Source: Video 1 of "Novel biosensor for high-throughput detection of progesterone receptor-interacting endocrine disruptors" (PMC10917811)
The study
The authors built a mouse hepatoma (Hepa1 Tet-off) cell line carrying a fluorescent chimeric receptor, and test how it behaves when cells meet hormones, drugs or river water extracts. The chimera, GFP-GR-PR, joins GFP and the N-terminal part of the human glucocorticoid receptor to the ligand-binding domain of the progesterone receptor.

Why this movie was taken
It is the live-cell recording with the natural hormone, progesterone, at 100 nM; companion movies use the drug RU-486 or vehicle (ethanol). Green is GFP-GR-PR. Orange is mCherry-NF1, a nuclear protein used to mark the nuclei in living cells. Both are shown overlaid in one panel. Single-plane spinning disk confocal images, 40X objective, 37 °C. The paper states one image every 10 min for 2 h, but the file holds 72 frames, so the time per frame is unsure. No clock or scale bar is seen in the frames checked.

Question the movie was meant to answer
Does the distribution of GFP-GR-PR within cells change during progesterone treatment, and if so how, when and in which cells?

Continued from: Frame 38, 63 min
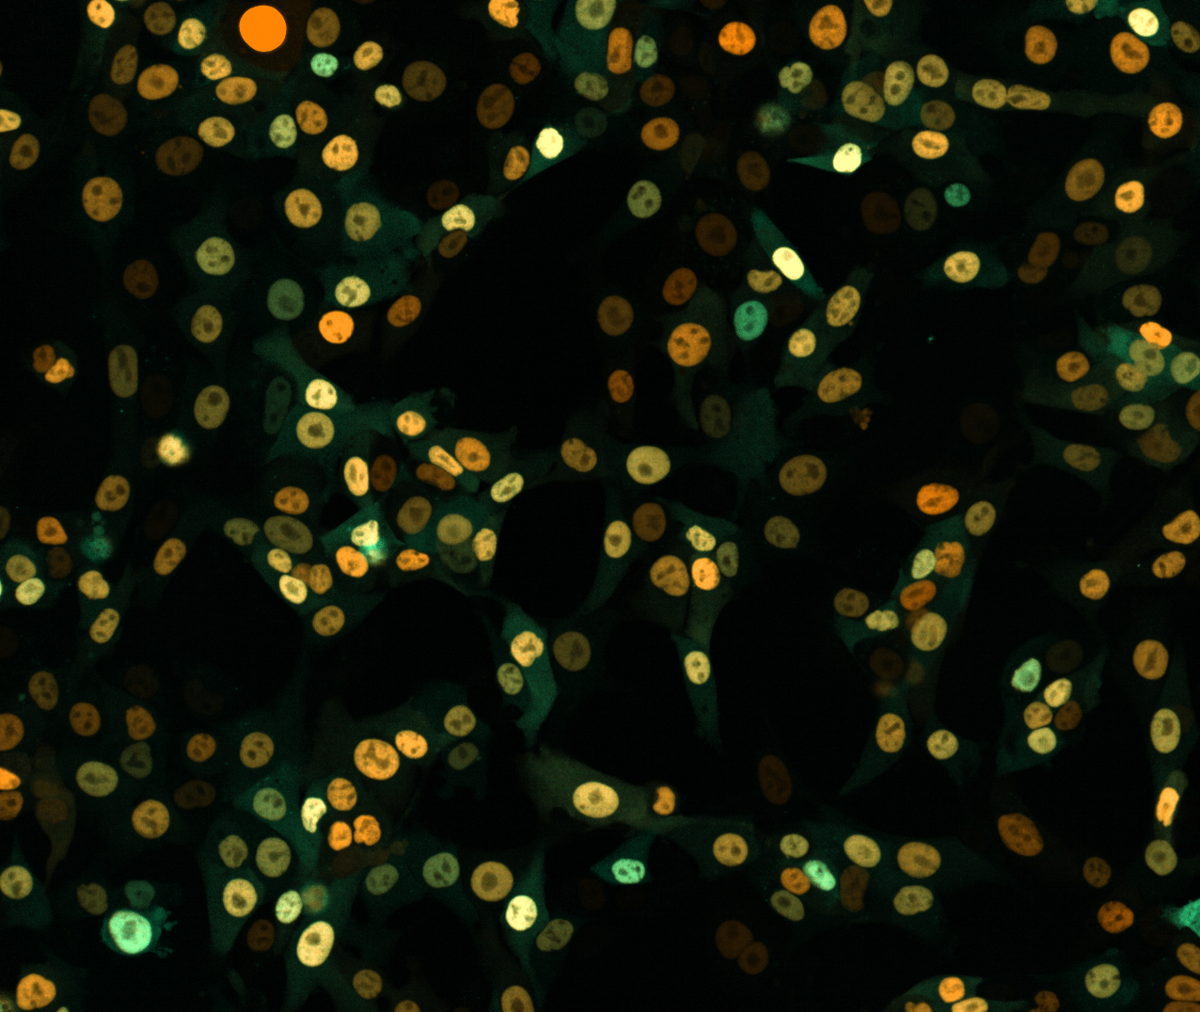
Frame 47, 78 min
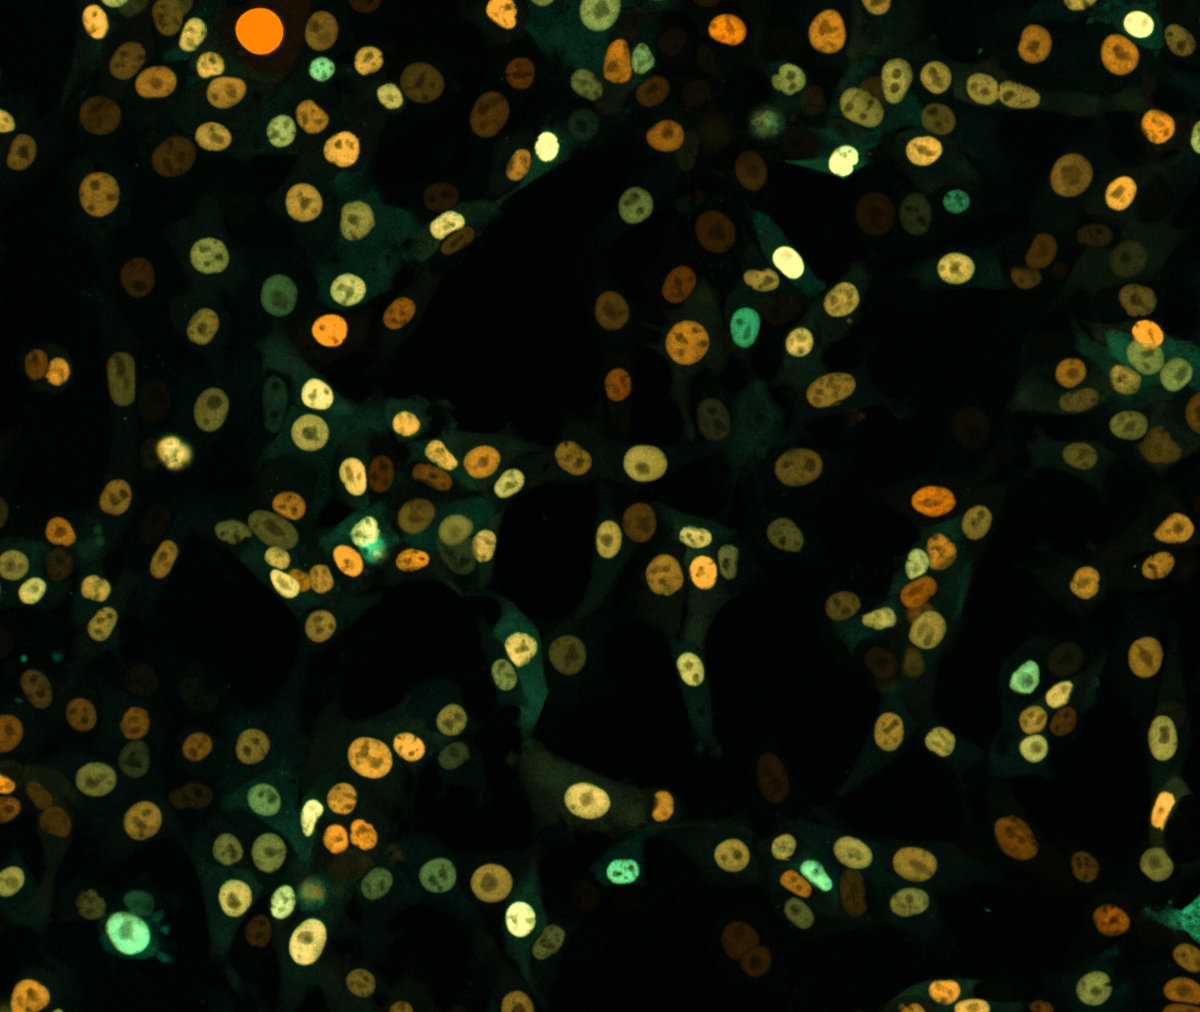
The chimera is close to, but not yet at, a steady nuclear distribution. Nuclear receptor still rises by several percent over these 15 minutes, the weakly NF1-marked nucleus below the upper-centre spindle cell gains about 15%, and the cytoplasm keeps falling, so net import continues slowly. The brightest nuclei, including that of the strong spindle cell, have reached the display limit and can hide further gain. Its cytoplasm still dims, to about a quarter of the starting level, which shows that transfer goes on. Near-steady levels need not mean stationary receptors: agonist-bound glucocorticoid receptor stays on DNA for only about 0.7–2.3 s in other cells (PMC3954550), and nuclear import and export probably continue.

Near the left edge, the two daughter nuclei of the recent division are now compact and bright with NF1, as expected if their rebuilt envelopes let them concentrate it again.

The very bright cell near the lower-left edge keeps small protrusions like those it had at the start. The rounder body beside it is a neighbouring nucleus that is itself gaining receptor, so this cell is not clearly dying and its own nuclear gain fits the hormone response.

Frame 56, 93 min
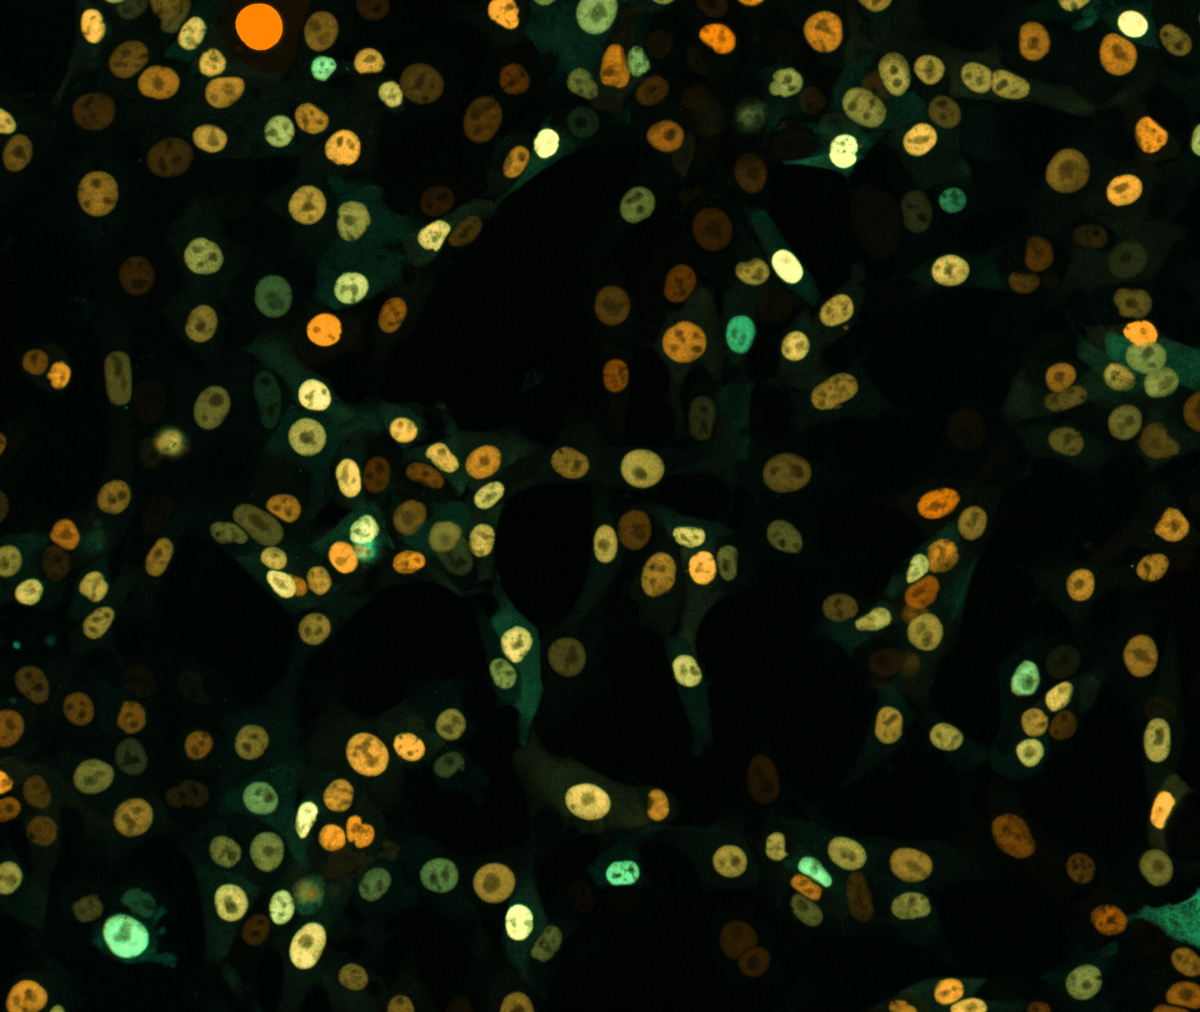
The chimera reaches an almost steady, mostly nuclear distribution. Nuclear receptor rises only about 5% in the typical expresser over these 15 minutes, and about 95% of the eventual gain is now complete. The weakly NF1-marked nucleus below the upper-centre spindle cell still gains about a tenth and keeps its dark nucleolus-like areas. The spindle cell retains about a fifth of its starting cytoplasmic receptor. Progesterone-bound chimera is therefore probably nearing balance between import, chromatin binding and export, with no sign of a return to the cytoplasm.

The cell cycle continues meanwhile. Up and to the right of the spindle cell, a receptor-poor cell loses its compact NF1 nucleus between about 90 and 91 min, and the marker spreads faintly through a much larger oval. This is probably nuclear envelope breakdown at mitotic entry, which frees NF1 to mix with the cytoplasm; with so little receptor, the cell says nothing about the hormone response.

The two daughter nuclei near the left edge are rounder and slightly farther apart, consistent with re-formed interphase nuclei.

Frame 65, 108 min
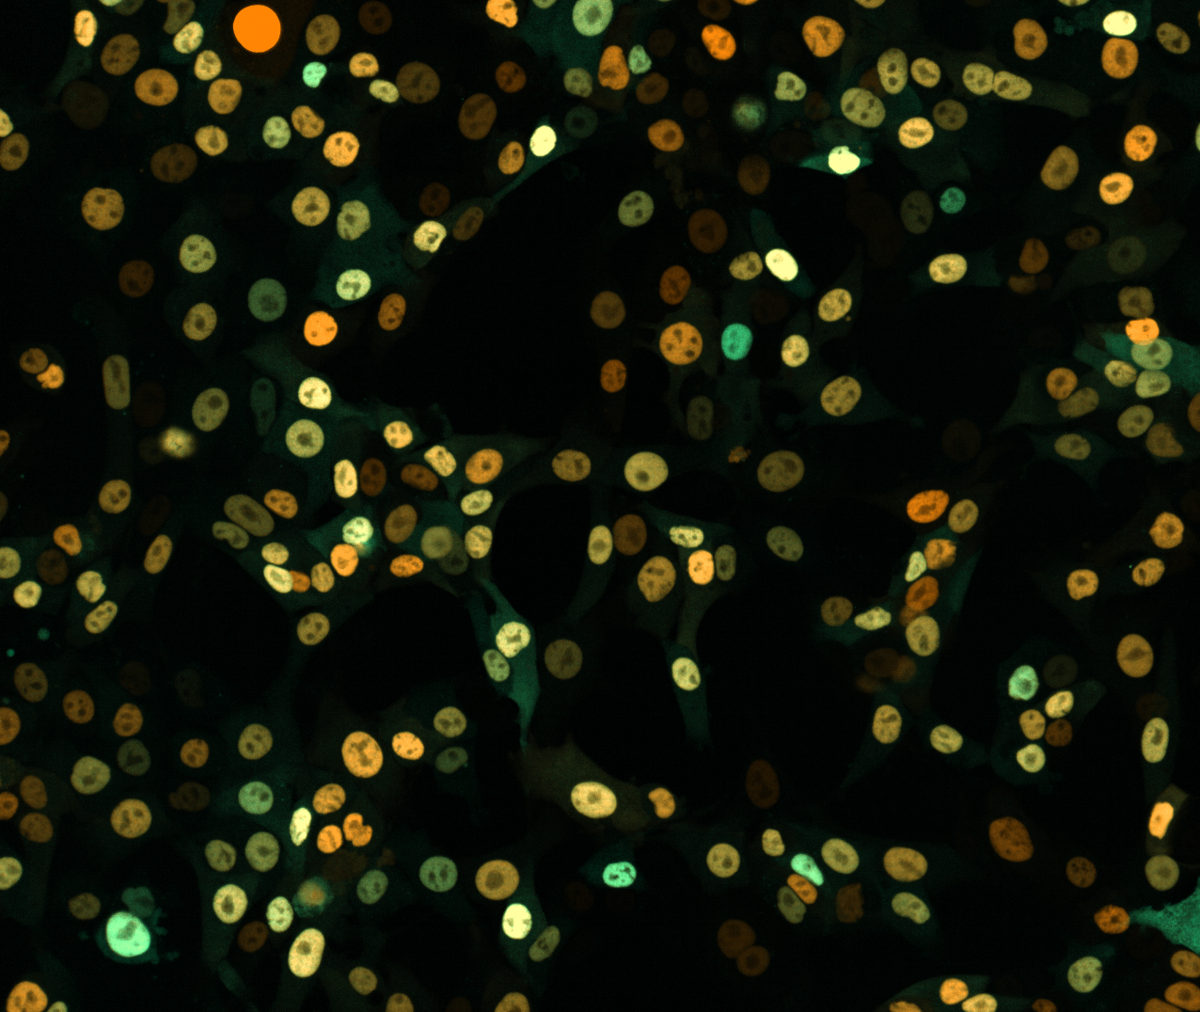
The chimera stays mostly nuclear, and the progesterone response is now essentially at its plateau: nuclear receptor rises only 2–3% over these 15 minutes in the typical expresser. The weakly NF1-marked nucleus below the upper-centre spindle cell stays receptor-rich and still gains slightly, while the spindle cell keeps a small remnant of cytoplasmic receptor. Continued hormone occupancy probably sustains this balance. The lack of net return to the cytoplasm does not mean that export has stopped.

To the right of and above the spindle cell, a strong expresser changes differently: its lobed nucleus shortens and widens, and its dark nucleolus-like areas shrink to a single small spot by about 101 min. Contraction or a tilt in the focal plane could explain this. Most of this nucleus is also at the display limit, which can hide nucleoli, so it is not clear evidence of extra import or of condensed chromatin.

Near the upper-left corner, a receptor-poor nucleus gives way to a faint, larger NF1 signal between about 103 and 105 min and the cell rounds up, probably after mitotic envelope breakdown. The cell that lost its nucleus around 90 min elongates and narrows in the middle by 108 min, probably in anaphase or early cytokinesis.

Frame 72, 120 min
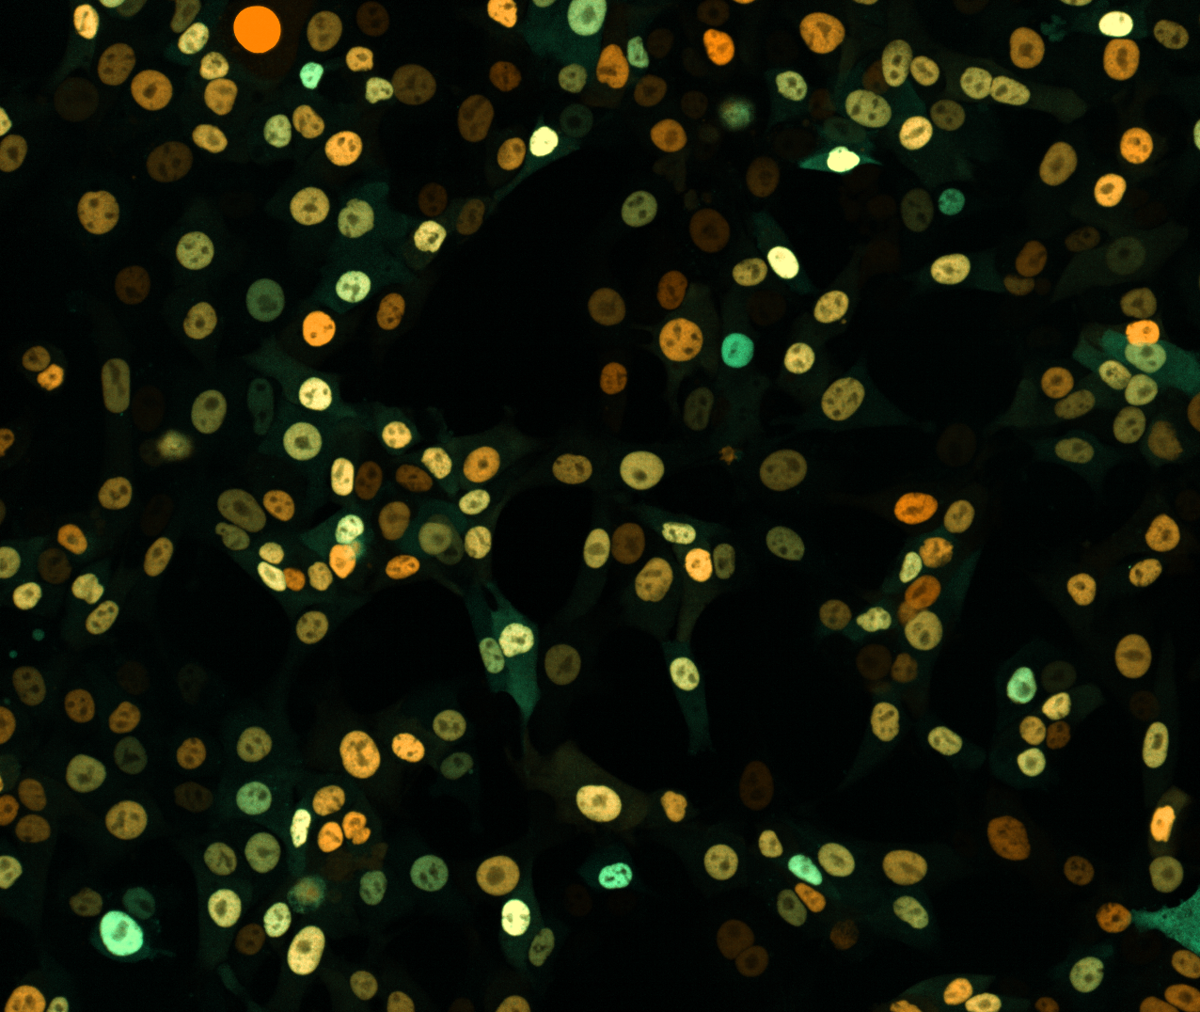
The chimera ends the recording at the same mostly nuclear plateau. Receptor-expressing nuclei hold their mixed GFP-NF1 signal, the weakly NF1-marked nucleus below the upper-centre spindle cell stays receptor-rich, and nucleolus-like areas remain dark. The typical nucleus is about six times as rich in receptor as its cytoplasm, the reverse of the start. The upper of the paired cells left of the spindle cell below the central cluster keeps more than half of its initial cytoplasmic signal although its nucleus has filled, so cells probably settle at different import-export balances, perhaps set by receptor level or chaperone binding.

Overall, GFP-GR-PR moved gradually from cytoplasm to nuclei in nearly all expressers, mainly over the first hour, without visible return. In the vehicle companion movie the chimera stays cytoplasmic for the whole recording, so the shift follows progesterone, probably through the PR ligand-binding domain.

Up and to the right of the upper-centre spindle cell, the receptor-poor mitotic cell splits at about 110 min into two main bodies surrounded by blebs, and NF1 then begins to concentrate in each. This is probably cytokinesis followed by nuclear rebuilding. Near the lower-left edge, the very bright cell has drawn in most of its protrusions and its nucleus remains receptor-rich.

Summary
GFP-GR-PR reports progesterone by changing compartment. Before hormone acts, chaperones probably hold it mainly in the cytoplasm, and binding through the PR domain should favour nuclear import and chromatin retention. At 0 min, receptor fills cell bodies and processes, at levels that vary widely between cells, and a typical nucleus holds only 0.6 times as much as its cytoplasm. Nuclear gain begins by 7 min and nuclei pass their cytoplasm by about 17 min (ratio 1.2). The ratio is about 3 at 47 min, 4 at 63 min and 6 at 120 min. About half of the nuclear gain is complete at 35 min and about 78% at 63 min; it levels off after roughly 93 min, with no visible return. This looks like import gradually overtaking export and then balancing it, although steady images cannot show exchange. A few cells lose compact NF1 nuclei, probably at mitosis, and must be judged separately. All times come from frame numbers. One mitosis offers a check: envelope breakdown to chromosome separation takes 11–12 frames, about 19 min at the interval used here but about 2 h at 10 min per frame. The shorter time is more plausible for an ordinary division.

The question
Yes. In nearly all receptor-expressing cells, GFP-GR-PR moves from cytoplasm to nucleus, mostly during the first hour; of 126 expressers followed throughout, 99% end with a receptor-enriched nucleus. The weakly NF1-marked cell just below the broad triangular cell shows it well: its cytoplasm holds receptor at 0 min, its nucleus is receptor-rich by 47 min, and it stays so at 93 and 120 min. A very bright NF1 nucleus in a cell without receptor does not change, which argues against a general colour shift. The vehicle movie supports hormone as the cause: there the ratio stays near 0.63 for the whole recording. RU-486 gives a slower, incomplete shift, to a ratio of only about 1.5. Bleaching explains part of the cytoplasmic loss: vehicle cytoplasm falls by about a fifth, whereas progesterone-treated cytoplasm falls by two thirds. The time of hormone addition is not marked, so absolute lag stays uncertain.

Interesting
First, completeness varies. About one expresser in seven still has more than half its initial cytoplasmic signal at 120 min, including the upper of the paired cells left of the spindle cell below the central cluster. Cytoplasmic receptor also remains in a crowded cluster near the right edge, where overlap complicates the reading. Receptor level, chaperone supply or hormone metabolism could set each cell's balance. I am fairly sure of the variation but not of its cause. Ratios plotted against total receptor across progesterone doses would test this.

Second, a cell near the left edge divides: its NF1 nucleus disperses at about 32 min, two bodies appear at about 52 min, and NF1 collects in two nuclei from about 55 min. Another cell, up and to the right of the upper-centre spindle cell, disperses its NF1 at about 90 min and splits at about 110 min. Daughters may re-import hormone-bound receptor as envelopes rebuild, but in HeLa cells glucocorticoid receptor is excluded from nuclei into early G1 (PMC3146484). The receptor here is too dim to judge. DNA and envelope markers in strong expressers would test it.

Third, the broad triangular cell has NF1 in its cytoplasm throughout, yet its receptor leaves the cytoplasm normally and its nucleus gains about fourfold. A leaky envelope is therefore unlikely; excess NF1 or impaired NF1 import is a better guess. A separate NLS-tagged reporter would distinguish these.

